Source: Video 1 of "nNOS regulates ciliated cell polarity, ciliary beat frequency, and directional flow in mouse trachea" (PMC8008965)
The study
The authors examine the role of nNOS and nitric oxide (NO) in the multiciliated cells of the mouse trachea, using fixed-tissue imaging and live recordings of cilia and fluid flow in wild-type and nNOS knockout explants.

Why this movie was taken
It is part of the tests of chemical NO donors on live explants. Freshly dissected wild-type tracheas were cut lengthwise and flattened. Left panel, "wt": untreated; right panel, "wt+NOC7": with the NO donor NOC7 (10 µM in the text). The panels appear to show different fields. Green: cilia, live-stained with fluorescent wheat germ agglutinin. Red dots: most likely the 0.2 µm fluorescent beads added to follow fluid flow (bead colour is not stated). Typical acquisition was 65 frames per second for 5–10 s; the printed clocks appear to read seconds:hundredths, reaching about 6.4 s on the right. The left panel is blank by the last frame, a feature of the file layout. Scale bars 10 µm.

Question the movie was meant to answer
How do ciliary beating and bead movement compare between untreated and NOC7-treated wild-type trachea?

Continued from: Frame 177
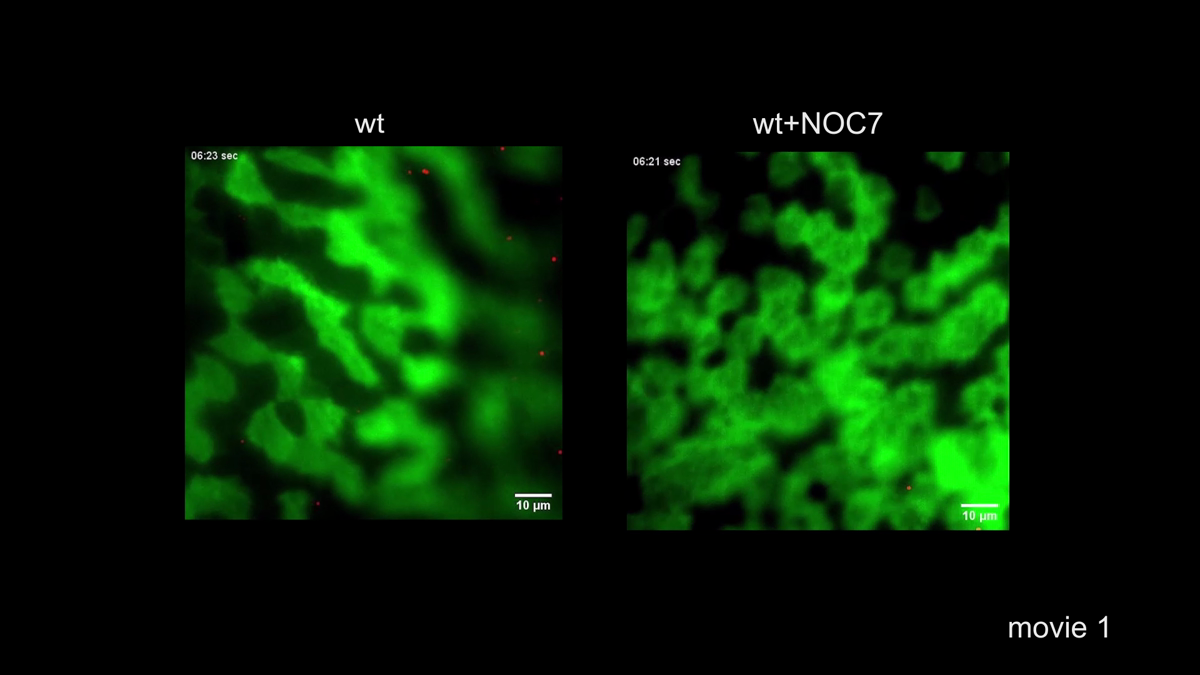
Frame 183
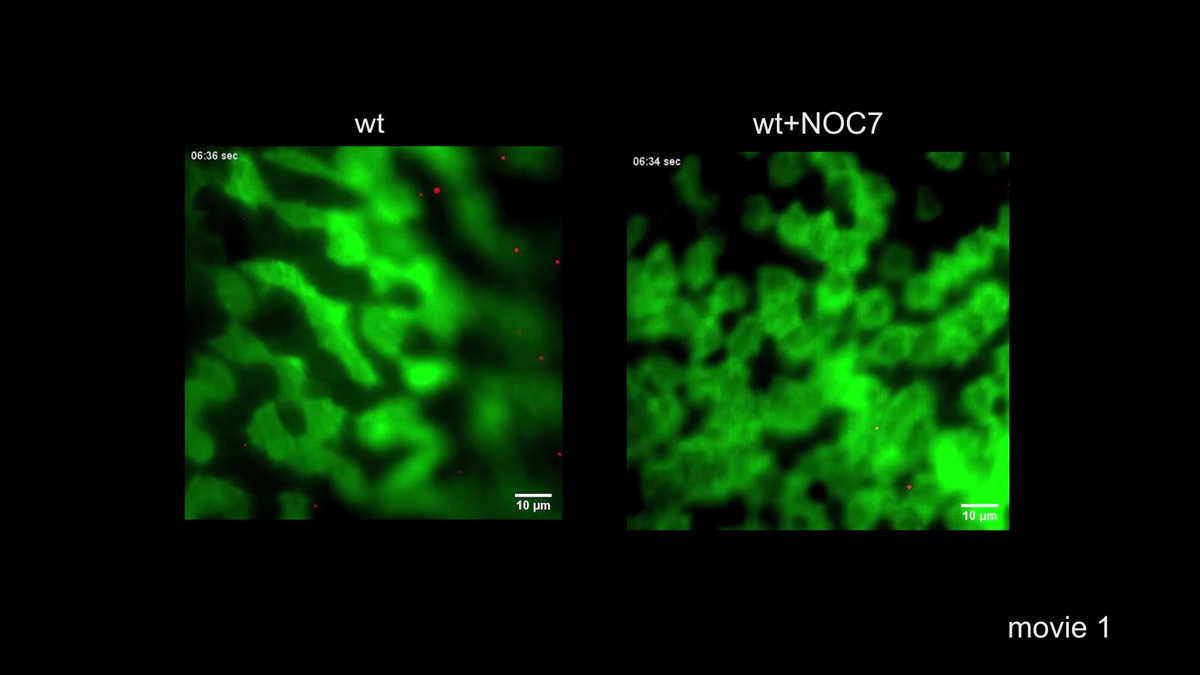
Untreated cilia step through the same three-part cycle twice, making the rhythm clearer. One bright tuft goes from elongated to compact to rounded and returns to the elongated outline after about 0.11 s, while a neighbouring in-focus tuft changes on the same schedule. That gives about 9 beats per second, but with only three samples per cycle, roughly 19 would look much the same.

The current stays graded. Two beads near the out-of-focus tufts travel together at about 27-30 µm/s with nearly constant spacing, so they probably share a fluid layer. Others farther out range from about 17 µm/s to almost still. A faint bead in the gap between in-focus tufts advances about 5 µm, roughly 23 µm/s, while the two beads that were rocking in place still make no headway.

Over NOC7-treated cells, the stuck bead remains and another comes into view over the tufts, probably from a different depth. It covers about 8 µm along the same path as earlier tracers, at around 40 µm/s. One bead cannot give a field average, but it shows that the treated pump was still driving flow after the tracers had thinned out, so any NO effect still cannot be separated from position.

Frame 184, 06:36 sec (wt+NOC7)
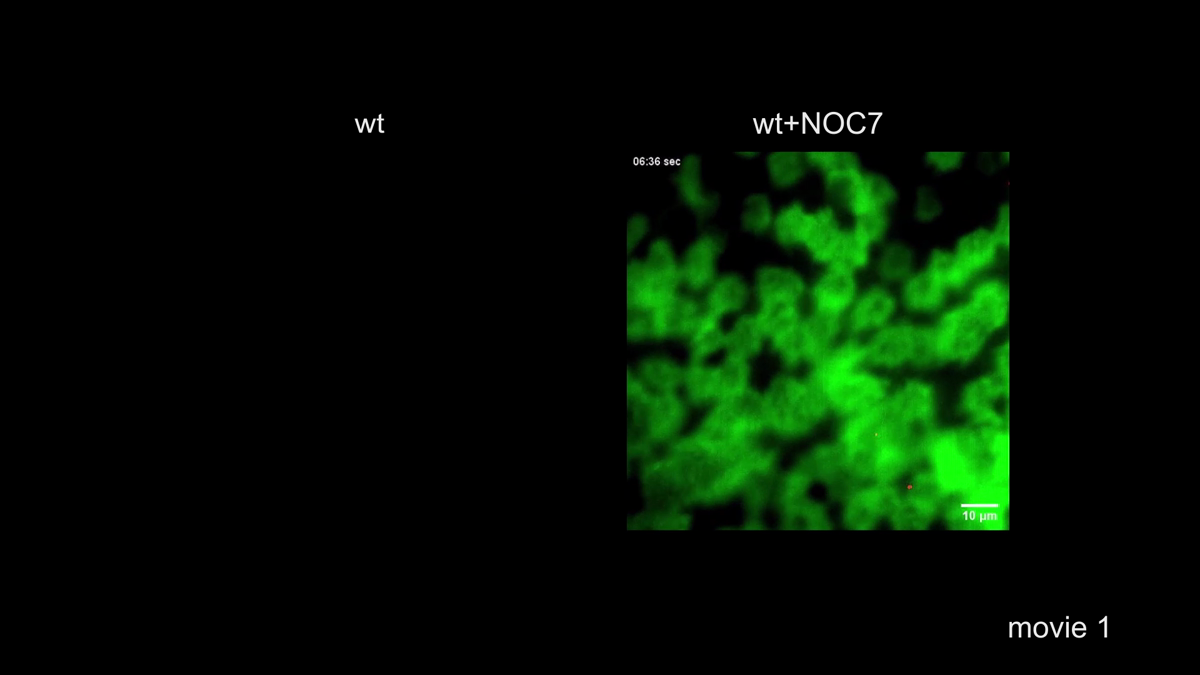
The NOC7-treated cells are still beating and moving fluid at the end. The bead that recently came into view over their tufts shifts a further 2 µm or so and dims, while the stuck bead nearby stays put, so this is real displacement and not tissue drift. That is roughly 50 µm/s, close to the 40 or so it has averaged since it came into view. The dimming probably means it is changing depth. Fine texture within the tufts shifts while their layout holds, which fits continued beating; one frame adds no frequency of its own. The untreated recording has simply ended.

Overall, both epithelia kept working pumps throughout. Across the whole field, treated beads moved about twice as fast on average, but over the tufts the speeds overlapped and varied mainly with position, probably including height above the cilia. Apparent rhythms were close in the two fields, slightly higher and more varied under NOC7. With different fields and no before-and-after record of the same cells, these frames neither demonstrate nor exclude an effect of NO. Because wild-type cells retain nNOS, their own NO may already suffice, but that is a guess.

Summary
Multiciliated cells pump fluid by repeated bending of their WGA-labelled ciliary tufts, and suspended beads report the local current. The clock runs in sixtieths of a second. Both epithelia pumped throughout. Untreated tufts leaned and recovered from the first frames (0-0.5 s) and repeated about every 0.11 s to 6.6 s, most cells appearing at 7-9 cycles per second. Treated tufts cycled too, typically at 7-10 and in some cells above 11, with more difference between cells. Across the field, treated beads moved about twice as fast (median near 30 against 16 µm/s). Most untreated beads, however, lay over out-of-focus tissue; those over or near tufts had a median near 27 µm/s, and a few reached 65-70 µm/s (near 2.6 and 3.8 s). Early in the movie (about 0.5-0.7 s) a parked treated bead broke away and joined the current. Tracers over treated cells had nearly vanished by about 5.8 s, though beating continued and a late bead still moved at about 40 µm/s. Neither tuft layout changed.

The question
The movie answers this only partly. It shows beating and directed bead transport with and without NOC7, so this exposure did not visibly stop the pump. Transport under NOC7 is faster on average and more uniform, but the gap nearly closes where untreated beads cross tufts. Apparent rhythms are similar, with a slightly higher middle value under NOC7 (about 8.6 against 7.9 cycles per second). Roughly three samples per cycle leave both open to aliasing, though the untreated value agrees with the 8.9 Hz measured in unstimulated mouse trachea (PMC2654158). If all frames from a 65-per-second recording were kept, the true rates and speeds would be about 2.3 times higher. Different fields and no before-and-after record prevent attributing any difference to NO.

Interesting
First, beads advance in pulses. In both fields their steps tend to repeat every three frames, near 9 per second, matching the tufts, and two stuck untreated beads rock at about 8 per second. In a companion wild-type recording with 8-Br-cGMP, where tufts appear to cycle every four frames, bead steps repeat every four. I am fairly sure individual strokes drive this, so beads near the cilia feel separate beats. Imaging above 200 frames per second, with bead height recorded, would show how far above the tips the pulsing persists.

Second, the treated tufts' bands become diagonal toward one edge, and the phase shifts steadily, by about 25° per micrometre over several micrometres. This could be a short metachronal wave or the visible sweep of individual strokes. I am confident of the shift, but undersampling makes its direction unreliable. Fast phase mapping would separate the two.

Third, flow keeps one direction across many cells separated by non-ciliated gaps, and this holds in both fields throughout the movie. Tissue-level polarity probably organizes this, and NOC7 is not needed for it. I am fairly confident of the alignment. Mapping basal-foot orientation in the same field after live flow tracking would test the cause.

